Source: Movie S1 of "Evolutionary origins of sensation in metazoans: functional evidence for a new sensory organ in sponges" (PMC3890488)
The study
The authors examine cilia on the cells lining the inside of the osculum, the chimney-like opening through which water leaves a sponge. They use electron and fluorescence microscopy, drug treatments, removal experiments and gene searches to ask what these cilia do.

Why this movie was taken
It is part of the basic description of the cilia, in a live, lab-grown freshwater sponge, Ephydatia muelleri. The sponge is labelled with the vital fluorescent dye FM1-43 (shown in green). Single panel; the white arrows mark cilia. Water passes out through the osculum in the living animal; the flow direction is not marked in the frames. The caption gives images at 50 ms intervals with 50 ms exposure, but the clock printed in the frames runs from 0.00 s to 88.16 s over 117 frames, about 0.76 s per frame on average, so the true frame spacing in this file is uncertain. Scale bar 50 µm.

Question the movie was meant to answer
How do the cilia in the osculum of a live sponge behave over time, and what kind of movement, if any, do they show?

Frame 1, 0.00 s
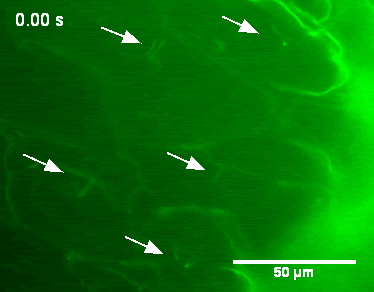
The osculum is the sponge's exhaust chimney, a thin-walled tube through which water leaves after being driven through the canals by the beating flagella of choanocytes, deep in the body. Its wall is two sheets of flat pinacocytes with a thin mesohyl between them, and the cells of the inner sheet, facing the outflow, bear the cilia being tested here. FM1-43 inserts into exposed membrane, so it outlines both cell surfaces and the ciliary membrane.

In this live tissue, the lining cells carry slender projections at the arrowed sites, about 4–8 µm long as projected here. Near the upper left arrow two run side by side, suggesting a pair on one cell. The longer, curved lines are probably cell margins or folds of the wall, and the diffuse brightness along one side is probably thicker or out-of-focus tissue.

One frame cannot show movement. If the cilia are motile, they should sweep through repeated bends and might help push water out. If they are non-motile, they should keep their shape or only be deflected by the current, which would fit a sensory role better. Slow sampling could hide a fast beat, so blurring of the shafts matters as much as displacement. For now, several shafts are distinct enough to follow individually.

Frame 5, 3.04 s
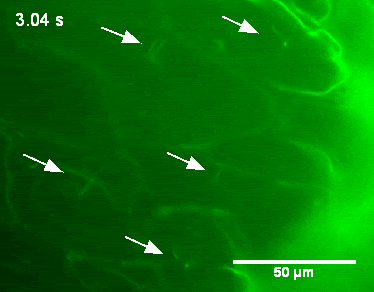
The cilia hold their posture over these five frames, which argues against active beating. The upper-left pair stays side by side at the same angle, and the shaft near the lower-left arrow keeps its tilt. The fainter ones near the upper-right and lowest arrows vary slightly in outline, no more than focus, noise or passive flexing in the outflow could explain.

Motile cilia in other animals typically beat at several to tens of cycles per second, as dynein slides the axoneme's microtubule doublets. At the stated 50 ms exposure, such strokes should smear the shafts or catch them in different positions from frame to frame; here the clearer ones stay narrow and in place. Several cilia all matching the sampling rate would be an unlikely coincidence. A very slow or intermittent beat remains possible.

The surrounding wall barely shifts, so the lining shows no obvious contraction that would carry the cilia along. Stillness fits a sensory role, but does not demonstrate one.

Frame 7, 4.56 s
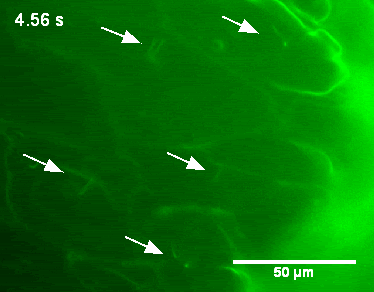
The cilia still hold their posture, with no stroke or change of bend during this further 1.5 s. The upper-left pair stays parallel, and the lower-left shaft still meets the long line beside it at the same angle. The small differences along the fainter shafts and the hazy wall are within the flicker between neighbouring frames.

The steadiness also bears on passive bending. In steady outflow, a flexible cilium would settle where drag balances the stiffness of its axoneme, so stillness does not mean the water is still. The shafts do not share one tilt, however: the upper-left and lower-left ones lean one way, the upper-right and lowest ones another. The current is therefore not visibly combing them all in one direction, although the curved wall seen in projection could mask a common lean.

The lining shows no contraction either, so this probably represents the osculum at rest, with no response for a sensory cilium to trigger.

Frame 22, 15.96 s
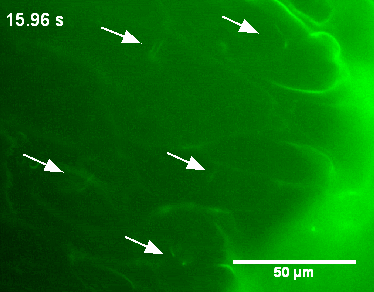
The lining is now slowly shifting or changing shape while its cilia still show no beat. The upper-left pair stays parallel at the same angle for another 11 s, and the lowest shaft keeps its tilt as it and the bright spot beside it move about 1 µm together, as if carried by the tissue. The lower-left and central shafts fade gradually without a visible sweep, most simply because they are leaving the focal plane.

The wall itself is less steady than before. The kinked margin near the upper-right cilium becomes a smooth, rounded bulge, and a bright spot and a short line emerge in the thick tissue and persist. Slow contraction or relaxation of the pinacocytes, probably actin-based, could do this, but so could focus drift through a curved wall. My earlier "osculum at rest" is therefore less secure, and nothing here links the change to ciliary sensing.

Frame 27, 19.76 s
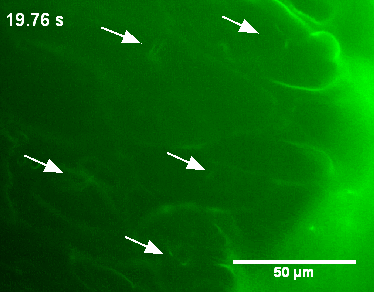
The cilia still show no beat while the lining beneath them moves. Over these 3.8 s the upper-left pair keeps its spacing and angle, and the upper-right cilium keeps its tilt, though all are faint. The lowest shaft stays tilted beside its bright spot, which flattens into a short curve. The central shaft is now too faint to count as evidence either way. The whole field also dims slightly, so part of this fading may be bleaching of the FM1-43.

The wall begins to enclose less space beside the upper-right cilium. The margin below the rounded bulge moves about 1 µm toward it, largely in one step between 18.24 and 19.00 s, while the top of the bulge hardly moves. The bright spot in the thick tissue shifts by less than 1 µm, and the arched margin above the lowest cilium becomes traceable further along. A focal plane sliding through a curved, tapering wall would draw the outline in like this; so would slow inward movement of the pinacocyte sheet. A shift of 1 µm cannot separate the two, so contraction stays open but unproven.

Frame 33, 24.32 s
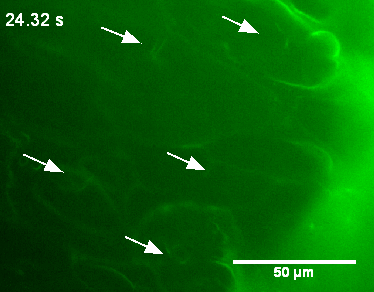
The osculum cilia again show no beat: over another 4.6 s the upper-left pair stays parallel, and the upper-right cilium keeps its tilt. These are now the most useful witnesses, because the wall around them continues to change. A drive from dynein should bend a shaft relative to its own base, whereas these shafts hold their angles. The lowest shaft is faint but keeps its tilt as it and its neighbouring spot move about 1 µm together, and the lower-left one remains as a shortened stub. The central shaft is too indistinct to judge.

The lining changes gradually and unevenly. The margin below the rounded bulge thins and moves roughly 1 µm closer to its top, a shallow notch sharpens where the two meet, and the arch above the lowest cilium becomes traceable further round. The bright spot in the thick tissue shifts by just under 1 µm and a second, fainter one appears nearby. Some membranes fade as others sharpen, so the curved wall is probably still moving through focus. The drawing-in at the bulge continues in the same direction as before, so slow tension in the pinacocyte sheet remains possible.

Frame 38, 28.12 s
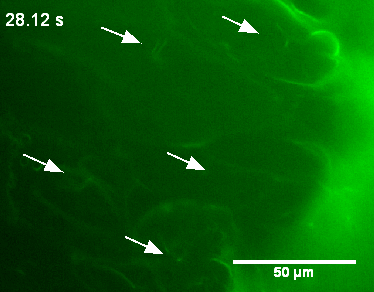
The cilia still show no beat, while neighbouring stretches of lining move in different directions. The upper-left pair is somewhat crisper at the same spacing and angle, and the upper-right cilium keeps its tilt. The bright spot beside the lowest cilium regains its compact form and moves almost 2 µm toward the upper-left pair, and the faint shaft beside it moves the same way at a similar tilt. Shaft and spot travelling together look like structures carried by the tissue, not a stroke.

The lining draws in along its border with the thick tissue. The margin below the bulge moves another 1 µm or so toward the bulge's top, the rounded margin beyond the central arrow sits slightly further from the thick tissue, and the bright spot within that tissue moves less than 1 µm. The upper-left pair shifts about 0.5 µm the opposite way, so sideways stage drift cannot explain this. A curved wall passing through focus could, as could slow deformation by pinacocytes. The inward direction is now the same at several sites, which keeps contraction in play without establishing it.

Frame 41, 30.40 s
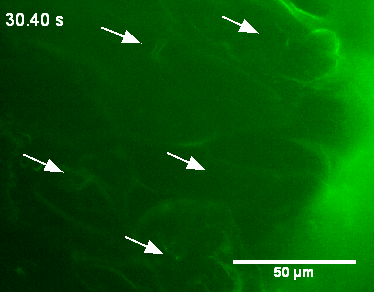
The lining changes visibly in this interval while its cilia again show no beat. The upper-left pair keeps its spacing and angle, and the upper-right cilium holds its tilt close to the wall that changes most. The lowest shaft and its spot move about 1 µm further together toward the upper-left pair.

Up to 29.64 s the margin below the rounded bulge is still mostly a smooth line. At 30.40 s it is split and branched, with one strand closer to the bulge's top and another beyond it, and the notch above is more irregular. Extra lines also appear along the border beyond the lowest cilium, while the bright spot in the thick tissue, fading since 28.88 s, is nearly lost. Probably a folded part of the pinacocyte sheet has come into focus, since separate stretches of wall change together and the bulge's top barely moves. Wrinkling of the sheet as it draws in could contribute. Video compression may exaggerate the suddenness, so I would not read it as a twitch.

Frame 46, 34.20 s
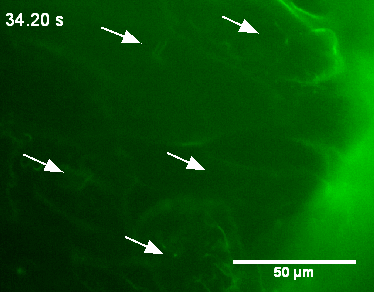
The cilia still show no beat over these 3.8 s, although the lining around them is changing. The upper-left pair keeps its spacing and angle. The brighter lower part of the upper-right cilium shortens toward a spot, while the faint oblique shaft above it is still traceable at its old tilt. The bright part has therefore probably changed its depth relative to focus, without the cilium as a whole swinging.

The pinacocyte wall changes step by step. The branches below the bulge become more compact by about 32 s; then the lower side of the bulge broadens, filling the notch, and its outline becomes more angular. Near the lowest cilium a fine membrane line sharpens, and the bright spot beside the shaft moves just over 1 µm toward the upper-left pair, which itself shifts slightly the other way. Uniform sideways drift therefore cannot explain this. Folds passing through focus remain the simplest account of the changed outlines, but local wall deformation is plausible. The space inside the bulge hardly narrows further in this interval.

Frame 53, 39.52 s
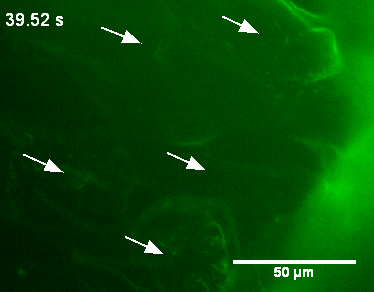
The cilia again show no beat, while the lining beside the thick tissue creeps 1–2 µm away from that tissue over 5.3 s. The upper-left pair fades but keeps its spacing and angle, and the upper-right cilium keeps a compact bright part below a faint oblique shaft, with no further tilt evident. The lowest shaft is short and dim but still visible beside its spot, and the two move together by about 1 µm.

The creep looks gradual rather than twitch-like: a small spot at the border of the thick tissue moves about 1.5 µm and becomes more distinct, and the membrane line beyond the lowest cilium shifts in a similar direction. The upper-left pair moves too, by more than half a micrometre, but toward the thick tissue. Parts of the lining are thus approaching one another, which gives some support to local deformation of the pinacocyte sheet, perhaps from slow actin-based tension or falling water pressure. Focus change still contributes, because the bulge's lower margin breaks up as the membrane line near the lowest cilium sharpens into a hook. These small displacements do not establish contraction of the osculum.

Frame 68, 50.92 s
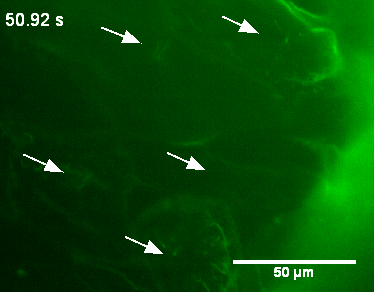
The osculum cilia show no beat, and the lining's creep slows almost to a stop by 43.32 s. Until then the earlier movement continues: the upper-left pair advances more than half a micrometre further toward the thick tissue at the same spacing and angle, the lowest shaft and its spot move together by about 0.6 µm, and the small spot at the thick-tissue border drifts just under 1 µm. The hooked membrane line near the lowest cilium stays sharp.

What follows should not be read as physiology. The picture at 44.08 s is the one at 43.32 s again, and from there the earlier frames return in reverse order, down to their fine random grain, so that 50.92 s shows the tissue as at 36.48 s. Live tissue and a camera would not repeat their noise. The border spot's turning back, the hook breaking up and the pair brightening are therefore earlier changes replayed backward. They are not relaxation, rocking of the wall or recovery of focus, and they add no independent evidence that the cilia keep their posture.

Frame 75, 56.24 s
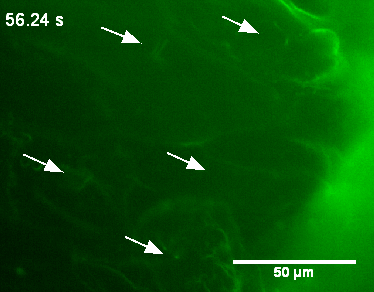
The osculum cilia show no beat, but this stretch brings no new physiology: it is 36.48 back to 31.16 s in reverse. The upper-left pair brightens at the same spacing and angle, the upper-right cilium stays in place, and the lowest shaft and its spot move 1–2 µm together, retracing a path they had already taken in the other direction.

The wall changes run backward too. The bulge's angular outer side becomes rounder, the looped strand at the thick-tissue border smooths, the small border spot almost disappears, and branching lines replace the sharper membrane near the lowest cilium. In the animal the order was the opposite: a rounded bulge became angular and the branches gave way to a sharper line. The apparent loosening of the bulge is therefore not evidence of relaxation or a pressure change. What survives is the earlier reading of a folded pinacocyte wall moving through focus, with some local deformation possible.

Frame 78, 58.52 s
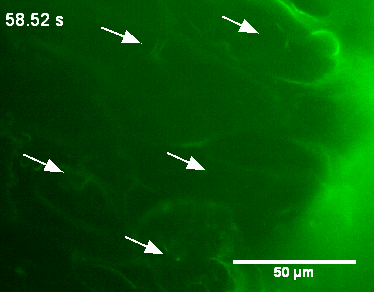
The osculum cilia show no beat, and the wall's quick return to a smoother form is its earlier change run backward. This stretch repeats 31.16 to 28.88 s in reverse. The upper-left pair keeps its spacing and angle, the upper-right cilium keeps its place and tilt, and the lowest shaft and spot stay together.

Between 57.00 and 57.76 s the branched pinacocyte margin below the bulge resolves into one smooth line and the notch above it clears, the same step that took place between 29.64 and 30.40 s with its direction reversed. The bright spot returns in the thick tissue and the branching near the lowest cilium resolves because their order is reversed as well. The match therefore does not show that the wall rocked back, that focus returned, or that the deformation was reversible. Whether the real wall ever recovered its smooth outline is not recorded.

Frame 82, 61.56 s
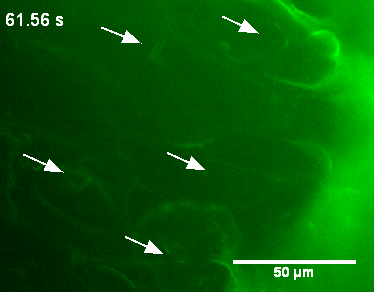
The osculum cilia show no beat over these 3 s, which repeat 28.88 to 25.84 s in reverse. The upper-left pair keeps its spacing and angle, though faint, and the upper-right cilium keeps its tilt. Near the lowest arrow, the spot loses its compact form and becomes a faint curved line; in its true order this was a curved line gathering into a compact spot, with the shaft carried along beside it.

The pinacocyte margin beyond the central arrow sharpens, the arch above the lowest cilium becomes more continuous, and the margin below the bulge shifts outward by about 1 µm. Read in the true direction, that margin was moving inward, so the outward shift here is no sign of the wall relaxing. The gains and losses of sharpness still fit a curved, flexible wall passing through focus, but they are the same gains and losses as before and cannot be counted twice.

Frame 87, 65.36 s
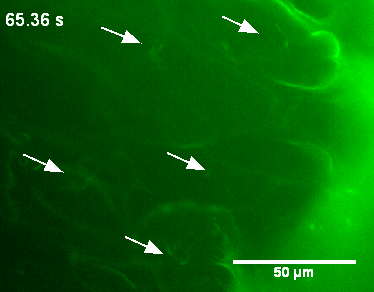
The osculum cilia show no beat over these 3.8 s, and the lining changes little; the stretch repeats 25.84 to 22.04 s in reverse. The upper-left pair keeps its spacing and angle, the upper-right cilium stays in place, and the short shaft near the lowest arrow is a little easier to trace at the same tilt.

The pinacocyte margin below the bulge slides outward, and a spot and a short streak in the thick tissue become clearer. In the true order the margin was moving inward while the spot and streak dimmed. The clearer look of tissue and cilia here is also helped by the returning brightness of the whole field, which is the earlier dimming run backward. Cilia that keep their posture while the wall beside them moves are probably not driving that movement, an argument this passage repeats but does not strengthen.

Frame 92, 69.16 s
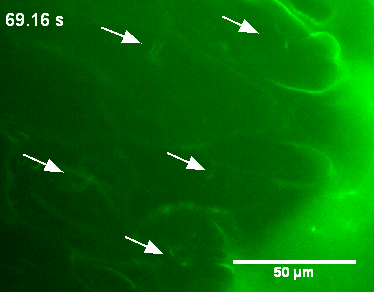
The osculum cilia show no beat over these 3.8 s, but their apparent return to focus is the earlier fading run backward. The stretch repeats 22.04 to 18.24 s in reverse. The upper-left pair sharpens at the same spacing and angle, the upper-right cilium keeps its place, and the spot beside the lowest shaft becomes compact while the shaft keeps its tilt. None of this independently supports loss of focus over movement, because no cilium is shown recovering.

The margin below the bulge moves 1–2 µm outward and becomes more smoothly rounded while the bulge's top moves less. Much of that comes as a step between 68.40 and 69.16 s, the reverse of the inward step between 18.24 and 19.00 s. The thick-tissue spot and the streak beside it brighten as the reverse of their dimming. The real wall was drawing in here, by focus change through a sloping wall, by slow deformation of the pinacocytes, or both.

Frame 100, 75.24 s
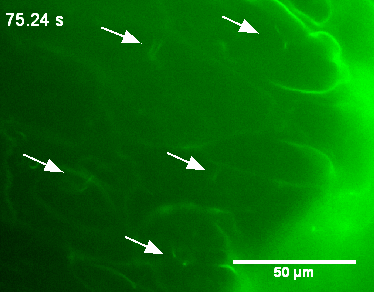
The osculum cilia show no beat over these 6 s, which repeat 18.24 to 12.16 s in reverse. A faint shaft becomes traceable near the central arrow and the lower-left one lengthens across the line beside it; in the true order these shafts were fading and shortening. The upper-left pair keeps its spacing and angle, and the upper-right cilium holds its tilt. The lowest shaft and its spot change place by less than 1 µm, without repeated swings.

The pinacocyte margin beyond the central arrow sharpens while barely moving, a fine membrane line below it becomes traceable toward the central shaft, and the thick-tissue streak fades. Reversed, these are a margin blurring and a streak appearing, as the plane of focus or the wall itself shifted. The reappearance of the central cilium is thus not a second, independent sighting, and the real recording never shows it coming back.

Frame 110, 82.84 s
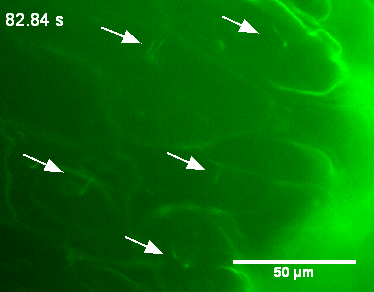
The osculum cilia show no beat over these 7.6 s, and cilia are traceable at all five arrowed sites only because the replay has run back to the opening of the recording. The stretch repeats 12.16 to 4.56 s in reverse. The upper-left pair separates into two narrow shafts, the lower-left shaft meets the line beside it more distinctly, the central one sharpens, and the lowest one shows more of its length while its spot shifts by about 1 µm or less.

Shafts re-emerging with their old shape would be good evidence for stiff, non-motile cilia if they had truly gone and returned. Here they are the original shafts shown a second time, with their fading reversed. The same holds for the lining: the bulge becomes more crinkled, the membrane line by the central cilium sharpens, the hooked margin extends outward and the thick-tissue spot fades, each the reverse of a change already seen. The outward shift of the hook says nothing against a narrowing lumen.

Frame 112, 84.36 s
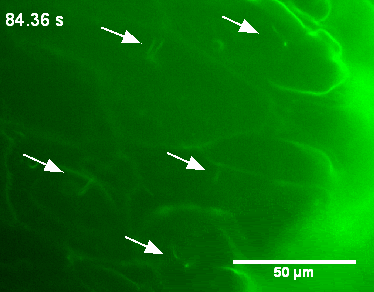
The osculum cilia show no beat over this 1.5 s, and the system hardly changes, as expected of a passage that repeats 4.56 to 3.04 s in reverse. The upper-left pair, the lower-left shaft and the central shaft keep their places and angles, and the upper-right cilium holds its tilt. The lowest shaft looks fainter and slightly more curved, but compression treats this part of the lining differently in the two copies, so I would not read this as bending.

The rounded spot between the two upper arrows looks like a small ring, perhaps a vesicle or the rim of a rounded cell, and the membrane line past the central cilium is slightly more continuous. Both small differences lie within the change of image quality. The one useful point is that these still moments look equally still in two differently compressed copies, so compression is not what hid a large ciliary stroke.

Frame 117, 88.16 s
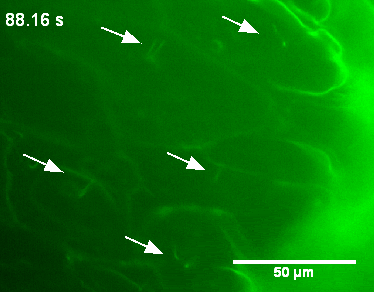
The osculum cilia end the file as they began, with no beat visible, but the end is the beginning shown again: from 84.36 s the frames run back through 3.04 s to the opening view. The upper-left pair, the lower-left shaft and the central shaft keep their places and angles, the upper-right cilium holds its tilt, and the lowest shaft is a gently curved line. That curve persists without reversing, so it is probably a resting shape or passive bend rather than part of a stroke. The fine streaks beside the bulge and the second line outside the curved margin are small differences of image quality in tissue that barely moves.

The distinct footage therefore lasts about 44 s on the printed clock, not 88 s. Within it the traceable shafts held or only slowly shifted their posture, supporting non-motile cilia, although a rare beat could be missed. That makes them unlikely to drive the outflow and is compatible with sensing it, but this movie tests neither flow nor a cellular response.

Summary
Choanocytes elsewhere in the sponge drive water out through the osculum; the lining pinacocytes here carry slender cilia, about 4–8 µm long, outlined by FM1-43. No traceable shaft beat. The recording holds only about 44 s of distinct footage on the printed clock: 44.08 s repeats 43.32 s, and the rest is the first half played backward, down to its random grain. Everything that seems to return after 44 s is replay.

In the first half the lining changed far more than its cilia. The lowest shaft and the spot beside it slid together about 7 µm toward the upper-left pair, which itself moved about 3 µm toward the thick tissue. The space enclosed beside the upper-right cilium became some 10–30% narrower along different lines. The wall was thus drawing in rather than drifting as a whole. Slow pinacocyte deformation could do this; so could focus sliding through a sloping wall, where slanted structures also appear to travel. E. muelleri contraction cycles take about 40 min (PMC9287330), so a few seconds or tens of seconds could catch only a fragment. Brightness fell by about a third to a half over the same period, perhaps from bleaching or defocus, which helps explain fading shafts.

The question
Largely answered for visible movement: the cilia show no bending strokes, only fading and slow displacement, so they look non-motile. From 0.00 to 4.56 s the clear shafts stay narrow and fixed. Through 43.32 s the upper-left pair turns no more than about 2° between successive frames and only a few degrees overall, where a sudden 8° swing would have stood out. The line joining the lowest shaft to its spot turns perhaps 10–20°, but gradually and one way, as tissue carriage or focus change would produce. The central shaft is lost in the second part of this period and cannot be judged.

The match between 0.00 and 88.16 s counts for nothing. The clock gives 0.76 s per frame, but at the 50 ms in the caption the distinct footage would last only about 3 s; speeds are therefore uncertain and a rare beat could be missed. Stillness argues against propelling water. Later work on this species proposes that osculum cilia are sensory and bend with flow (PMC11883242), but this movie tests neither flow nor response.

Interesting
First, two nearly parallel shafts, 2–3 µm apart, meet at one end near the upper-left arrow (0.00 s). They may belong to one cell, with both centrioles serving as basal bodies. I am confident of the pair, less of the shared cell; acetylated tubulin, basal-body and cell-border labelling would test it.

Second, cilia lean in different directions: the lowest and upper-right shafts oppose the upper-left pair. They may be too stiff to align with flow, or lack common polarity. Wall curvature makes this a low-confidence reading; three-dimensional imaging with tracer beads at varied flow rates would test it.

Third, different parts of the lining approach one another by micrometres before 43.32 s. I am fairly sure of the unequal displacement in the image, but not whether tissue or focus moved, and no recovery was recorded. The dye matters here: in mammalian sensory neurons FM1-43 enters and blocks mechanosensitive channels (PMC1779769), so a labelled lining might sense flow abnormally. Original frames with verified timing, volumetric imaging, actin inhibition and an unlabelled control would separate these.

